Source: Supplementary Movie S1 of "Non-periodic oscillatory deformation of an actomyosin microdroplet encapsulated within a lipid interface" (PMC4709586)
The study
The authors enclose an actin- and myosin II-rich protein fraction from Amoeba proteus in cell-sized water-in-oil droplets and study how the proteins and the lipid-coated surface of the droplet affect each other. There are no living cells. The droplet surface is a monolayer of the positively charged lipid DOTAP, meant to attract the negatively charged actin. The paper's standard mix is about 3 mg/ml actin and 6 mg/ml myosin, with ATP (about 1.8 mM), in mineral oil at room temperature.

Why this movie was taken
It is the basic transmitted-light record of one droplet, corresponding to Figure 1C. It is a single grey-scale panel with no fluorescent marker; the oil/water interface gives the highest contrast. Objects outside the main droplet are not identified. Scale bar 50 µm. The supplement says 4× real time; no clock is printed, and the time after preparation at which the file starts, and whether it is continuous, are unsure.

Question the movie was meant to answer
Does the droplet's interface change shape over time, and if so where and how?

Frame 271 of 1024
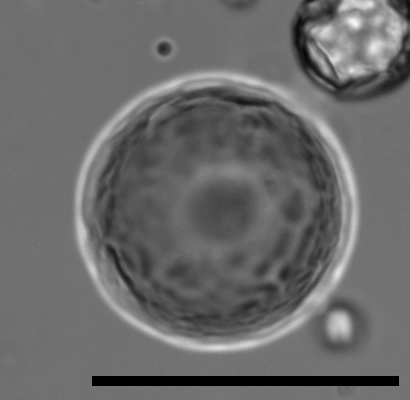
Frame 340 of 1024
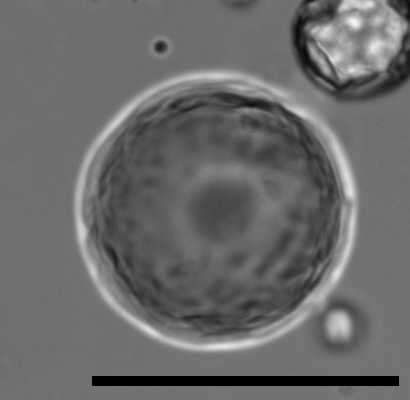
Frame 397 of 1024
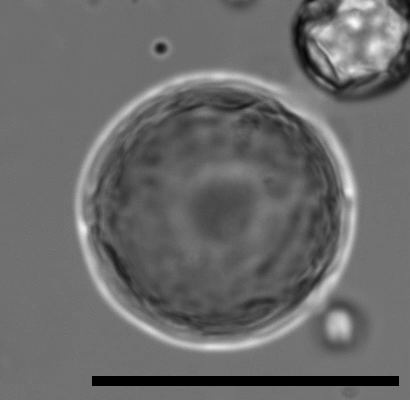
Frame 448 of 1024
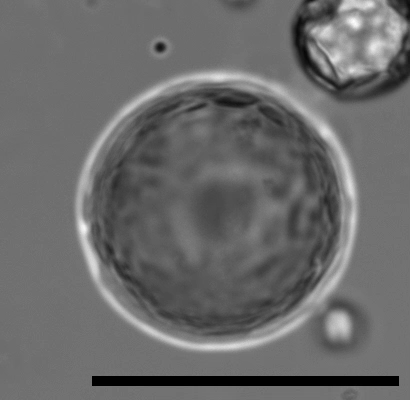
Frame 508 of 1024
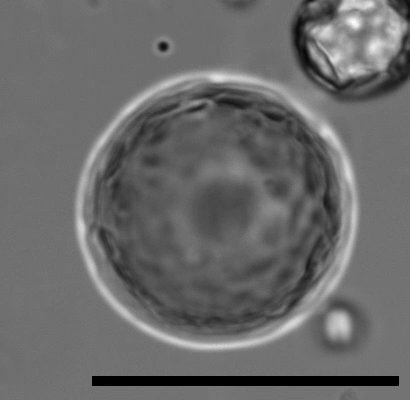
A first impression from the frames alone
Two interface notches appear at about the same time at antipodal points. Frames: near frame 340 a small notch with a bright edge appears on the right flank and another on the left/lower-left flank. In frames 380, 397 and 410, a line joining them passes, by eye, through the droplet centre. The right one then fades by about 448 while the left one deepens. The notes describe these as separate local events and do not mention the alignment. Inference: an imaging plane cuts a great-circle belt at two opposite points, so the pair could be the two sections of one circumferential tension line or crease, rather like an incipient furrow. It could also be force balance, in which a bundle pulling on one side is anchored on the other. Chance is a real alternative for one pair.

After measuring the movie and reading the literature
Two facing droplet marks, pairing probably chance
Two small marks appear on opposite sides of one droplet filled with contracting actin and myosin, but only one is a clear dent and they start differently, so they are more likely separate events than two cuts through one belt.

The decisive test cannot be run: no z-stack with labelled actin exists, and there are two droplets. What follows concerns one pair of marks in one droplet.

The surface in this movie is being dented and folded by contracting actomyosin. The first reader saw two notches at opposite ends of a diameter and suggested one belt cut twice by the focal plane.

Both marks are there. In frames 361-421 bright rim spots stand at 187-188° and 9-10°, 177-178° apart. Only one of the two is a clear notch. The left is 1.6 px (0.26 µm) deep, deepest at 195-198°. The right is mostly a break in the rim, with an outline dip of at most 0.6 px near 0°. The right grows gradually to frame 341; the left jumps between frames 347 and 355, then ends sharply near 470. The movie matches Fig. 5A, so one frame is very probably 0.1 s.

A belt should make opposite points dent together. Outline dents do not: 180° ranks last of 31 separations over the movie (r -0.19) and 29th during the event (-0.31), although the whole-movie test finds a 15% injected coupling. None of 26 coexisting notch pairs face each other (1.2 expected). Facing bright-spot pairs are 5 of 70, with about 3 expected.

Rim brightness speaks the other way. The two traces correlate at 0.51. In frames 300-500 and 350-470, 180° ranks first of 31 (r 0.20-0.29), and 0.16 remains at 350-470 without the pair. But that window was picked because of the pair, and in frames 500-700 the same measure ranks 29th-31st. Three of eight count thresholds give p of 0.014-0.050; five do not.

S2 also gives a warning. It has a strong facing pair at 150° and 332°, and 180° ranks first in frames 300-500. Most of this comes from one axis, and facing pairs are 3 of 35 (1.7 expected). Its actin image shows an aster with bundles in many directions and no belt in that plane. If facing pairs are linked, loading of opposite bundles is likelier than a furrow; this is inference.

The source already reports repeated local dents, aster bundles, random events and a tug of war, but not alignment. Actomyosin rings causing furrow-like dents are known in vesicles.

Verdict: two real marks, one weak; simultaneity overstated; belt unsupported; chance alignment about 70% likely, with some link between opposite sides still open.

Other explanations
1. A circumferential belt or crease (about 7%). For: brightness alignment within 3°, overlapping lifetimes, the brightness correlation in that window, and a moderately high bright-arc score across the face (rank 10 and 12 of 90). Against: unequal onset and depth, outline dips 15° or more off opposite, negative outline correlation at 180°, no dark arc (rank 79 and 61 of 90). A belt above or below focus cannot be excluded.

2. Opposite bundles of one aster loaded together (about 17%). For: in S2 an aster with bundles is seen and dents at 150° and 332° deepen together by frame 480 (-5.7, -4.9 px); S2 outline correlation at 180° is 0.33, rank 1 of 31, in frames 300-500 and 0.15-0.28, rank 1, in 60-500. Against: it rests largely on one axis (0.12 without it), the 332° dent began earlier, frames 60-300 and 500-700 show no excess (ranks 15-26 and 11-18), and facing pairs are 3 of 35 (p 0.25).

3. Focus, refraction or codec artefact making both marks (about 6%). For: the right mark is mainly a contrast break, and could be a fold just out of focus. Against: both are local and last about 100 frames, and the left includes an outline shift above 1 px.

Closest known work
PMC4709586 (source, opened; nearest): same droplet, local dents, aster bundles, tug of war. It does not examine whether dents face each other; that question is all that is left as new, and it is unproven here.

PMC8050101 (opened): actomyosin rings in lipid vesicles make furrow-like indentations; it cites Miyazaki et al. for rings in water-in-oil droplets (not opened). Differs: labelled bundled rings and large deformation; no ring is seen here.

PMC7295813 (opened): actomyosin bridges pull a cluster towards the droplet boundary against inward waves. Differs: cluster position, not facing dents.

PMC7349012 (opened, passages only): myosin clusters and directional flows in cortices at droplet interfaces. The passages do not describe facing dents.

PMC11607352 and PMC7173961: abstracts in searches only, not opened.

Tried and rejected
Edge at half of peak brightness: biased by bright spots; replaced by a fixed threshold. Neighbouring objects corrupt 22-82° and 296-336° in S1; masked, so 28% of the rim is untested. First S2 outline test was contaminated by the crop near the scale bar; redone with masking. A rim-peak tracker for S2 lost the droplet; discarded. Straight-chord test: high at the pair's axis (z 2.27 and 1.47), which would favour a link, but chords cross the droplet's fixed central optical pattern, so I do not rely on it. S2 time-shift null: 180° correlation 0.096 against a null maximum of 0.087, which favours co-timing, but it rests on one droplet and fixed dent positions. The windowed S1 test was run after the first draft and moved probability towards coupling.

